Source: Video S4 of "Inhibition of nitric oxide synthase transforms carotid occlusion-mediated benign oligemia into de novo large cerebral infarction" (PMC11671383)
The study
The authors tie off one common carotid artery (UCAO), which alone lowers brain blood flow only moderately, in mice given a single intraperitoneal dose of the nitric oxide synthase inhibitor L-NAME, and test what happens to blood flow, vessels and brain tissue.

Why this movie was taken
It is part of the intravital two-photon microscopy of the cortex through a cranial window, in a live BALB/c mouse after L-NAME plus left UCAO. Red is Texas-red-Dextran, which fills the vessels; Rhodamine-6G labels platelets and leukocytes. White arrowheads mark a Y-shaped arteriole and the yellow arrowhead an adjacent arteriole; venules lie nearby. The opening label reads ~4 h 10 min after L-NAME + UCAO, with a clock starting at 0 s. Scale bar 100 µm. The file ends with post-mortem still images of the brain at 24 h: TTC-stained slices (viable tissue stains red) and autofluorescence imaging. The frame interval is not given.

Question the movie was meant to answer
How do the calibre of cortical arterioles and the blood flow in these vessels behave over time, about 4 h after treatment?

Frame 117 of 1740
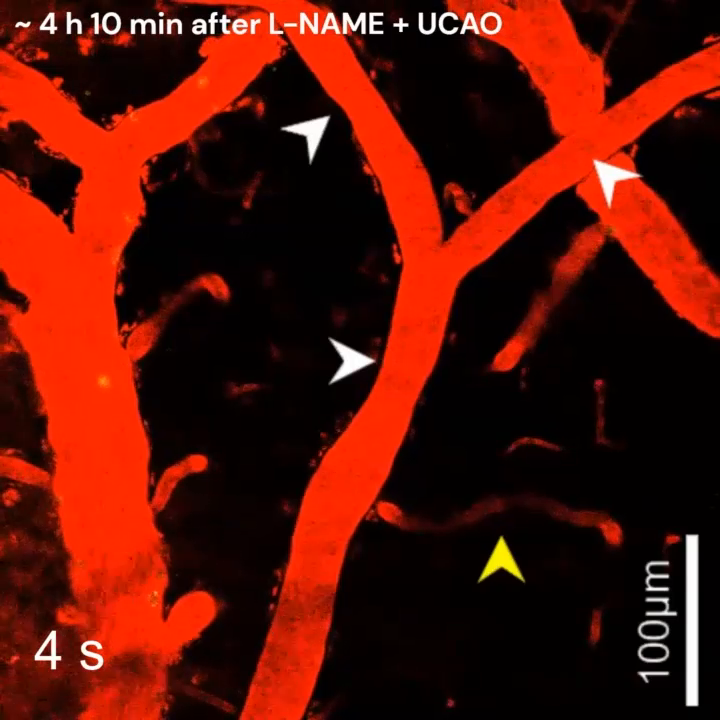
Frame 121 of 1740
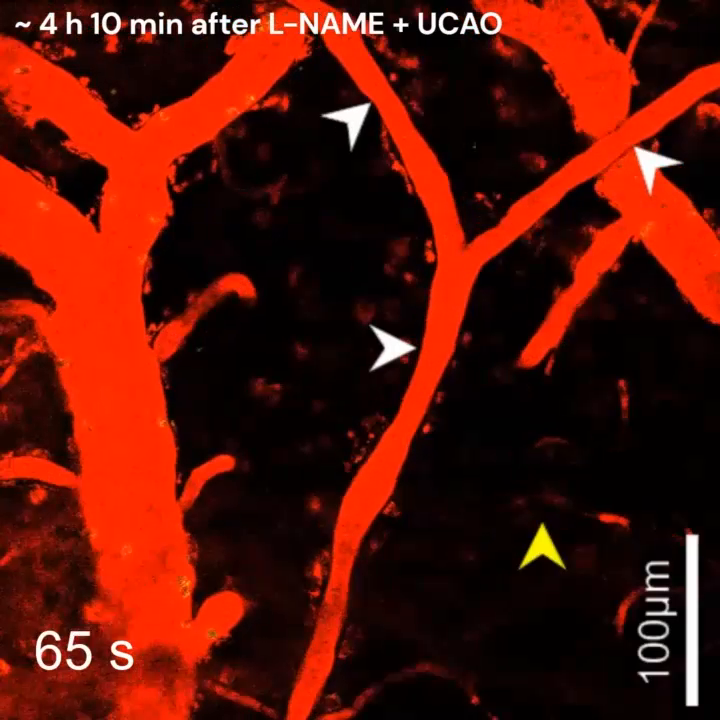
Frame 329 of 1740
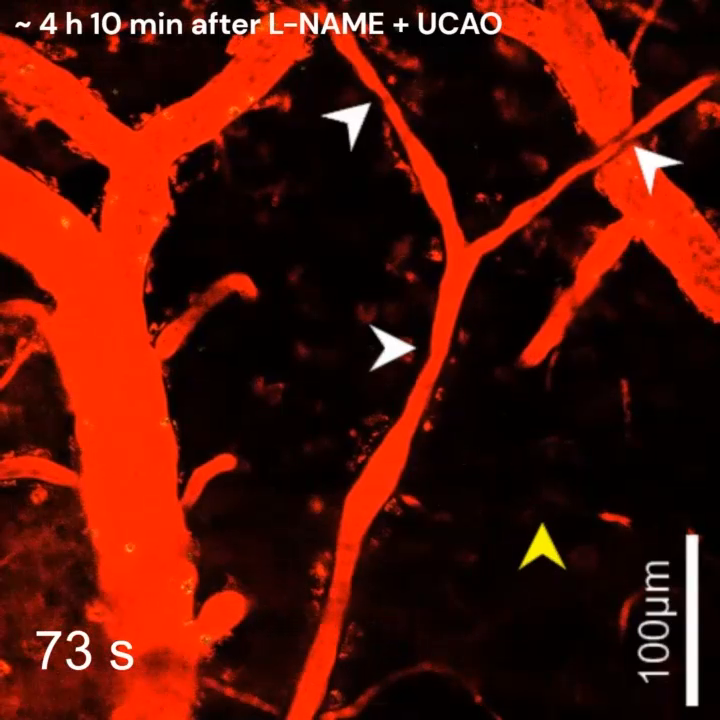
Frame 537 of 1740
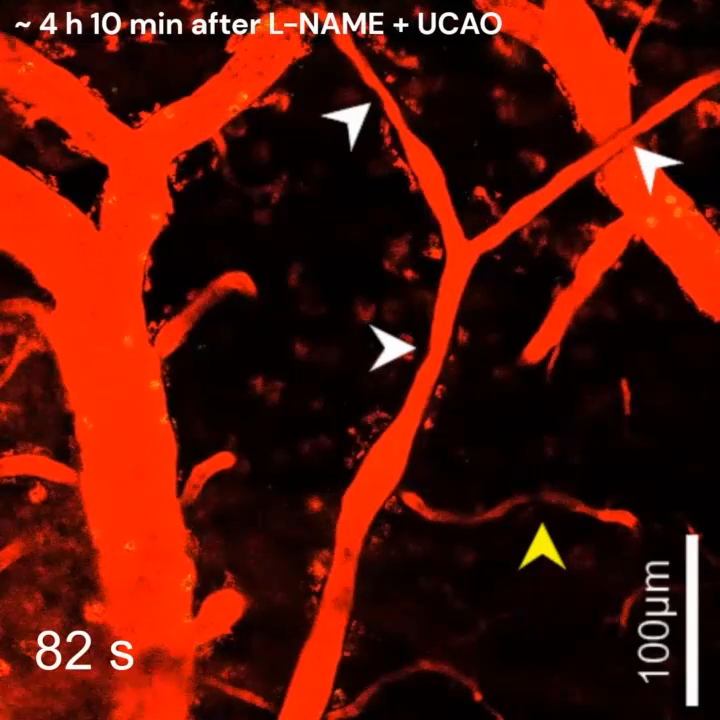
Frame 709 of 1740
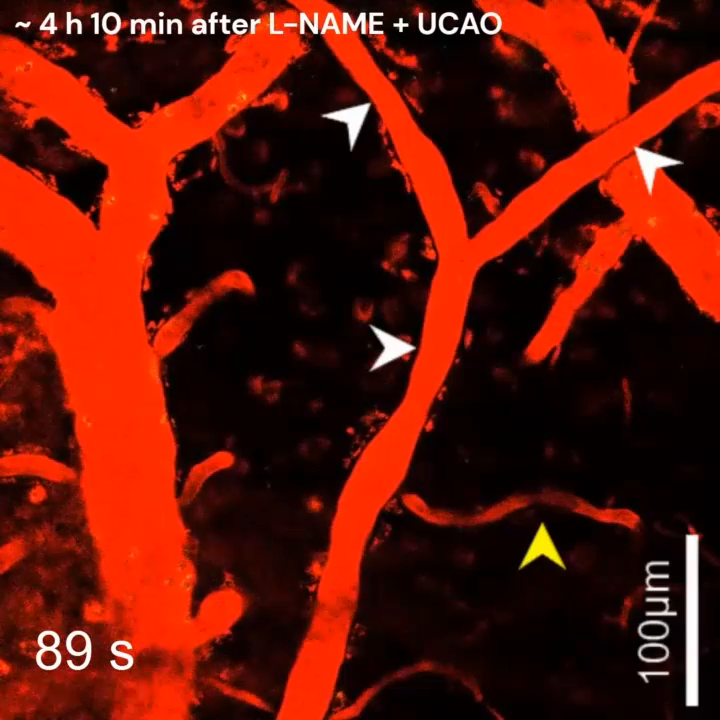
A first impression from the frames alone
A spontaneous, near-complete and reversible arteriolar constriction about 4 h after treatment. With no stimulus in view, the Y trunk goes from about 33 µm (4 s) to 22 µm (65 s) and 14 µm (73 s), then relaxes to about 30 µm by 112 s. Its branches reach about 7-12 µm. The adjacent arteriole loses its dye and refills, while venules in the same field keep their calibre, so the change is arterial and not a general focus effect. By 1/r⁴ scaling, 33 to 14 µm would raise resistance about thirty-fold for the time it lasts. An episode under about 2 min would be missed by sparse sampling. If such episodes recur, they could add up to hours of hidden ischaemia in a model where carotid ligation alone is mild. Recurrence is a guess, since only one episode was filmed.

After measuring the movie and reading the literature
Brain arteriole briefly clamps down, then reopens
In one mouse, about four hours after a drug that blocks nitric oxide was combined with carotid ligation, one brain-surface arteriole narrowed to about 40% of its width and reopened within about two minutes, an event the source paper already reports.

What is missing comes first. The onset was not filmed, cause was not recorded, and this is one event in one arteriole of one mouse. No other intravital clip opened lasts long enough to repeat or refute it. Figure S9, a non-infarcted mouse, is a set of stills and would miss a two-minute event.

The event itself is real. Of 136 measurable positions along the Y-shaped arteriole, 135 narrowed by more than 30% and 111 by more than half, and all 136 ended above 85% of early width. Mean width fell from 32 to 14 µm and returned to 30.5 µm. The two usable venule stations changed by about 6% or less. A thin arteriole lost its dye and refilled from about 73-75 s.

The clock jumps from 4 to 65 s between frames 118 and 121, with a 26-pixel shift and slightly different capillaries. Some focal change at the cut is likely. Afterwards the re-dilation is continuous in a stable field, so neither editing nor focus explains it. My separate focus controls on dim structures were inconclusive. The published figure prints times 25 s later than the movie for matching images, so the unfilmed gap is 61 or 86 s.

I asked whether the episode travels. The minimum comes at about 69 s in the lowest trunk, 78 s near the fork and 80 s in the far left branch, near 1.6-2.3 mm/min. But the bulge runs ahead, the right branch has the opposite order, the delay is gone by 70% recovery and a block bootstrap is wide. I keep this as a lead, not a finding.

The likeliest cause, inferred only, is transient spreading ischaemia: depolarization-linked constriction without nitric oxide. Two of two speckle movies opened show loss and recovery of flow over minutes, though these were chosen by the authors to show it. Vasomotion from nitric oxide loss is the main rival; a published L-NAME rhythm is much faster, near 7 s.

The paper already has it. Figure 5B's legend names the transient constriction, the matching flow change and probable further episodes; the results report single or recurrent spreading ischaemia in 10 of 27 infarcted mice. Milder depolarization-linked arteriolar constriction is known from two-photon imaging (PMC8037646). The thirtyfold resistance is a reasonable local geometric estimate (median 34), not measured flow, and accumulated hidden ischaemia remains untested.

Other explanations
1. NO-loss vasomotion or spasm without depolarization (about 25%). For: L-NAME plus a thromboxane agonist raises cerebral vasomotion (PMC3013104), whole-vessel change, irregular timing. Against: published rhythm is about 148 mHz (period near 7 s), not one event of at least 47 s. 
2. Myogenic, blood-pressure, anaesthetic or upstream-flow change (about 12%). For: none of these was recorded in this mouse. Against: group pressure and heart rate were not meaningfully different.
3. Splice or focal shift for the whole effect (about 2%). For: cut, shift and altered capillaries. Against: continuous re-dilation, venule calibre kept, progressive refill.
4. Thrombus (about 1%): the vessel stayed dye-filled and its outer calibre changed. Microvasospasms after SAH were static (PMC8395146).

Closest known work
Nearest: the source, PMC11671383 (opened): same event, same reading and recurrence suggestion. Left as new: only a calibre trace and a rough timing along the vessel. PMC8037646 (opened): two-photon, mouse, KCl-evoked depolarization; penetrating arterioles constrict to 75% then dilate to 119% and recover; calcium wave 77.5 µm/s. Same class; ours is deeper, surface, spontaneous, NO-blocked, and showed no dilation above early calibre by 112 s. PMC3013104 (opened): L-NAME with thromboxane agonist, vasomotion and CBF oscillation in rats; faster rhythm. PMC8395146 (opened): static pial microvasospasm after SAH in mice. PMC9259518, PMC3610342 (not opened, search result only) and PMC9259535 (not opened): depolarization with vasospasm or hypoperfusion. PMC7375109 not available.

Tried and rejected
Splice or focus as the cause of the 65-112 s change: rejected. Tile-header offset made my first thin-arteriole positions sample the arrowhead; those rows in checks are discarded and a check redone, with arrowhead-affected and jumpy columns ignored. The dim-structure focus controls in a check were inconclusive. Stations venR and brR_far failed. A smooth wave through the whole Y is rejected as stated: it fails in the right branch and bulge. S5 and S6 as controls: too short. S9 as a control: stills only.

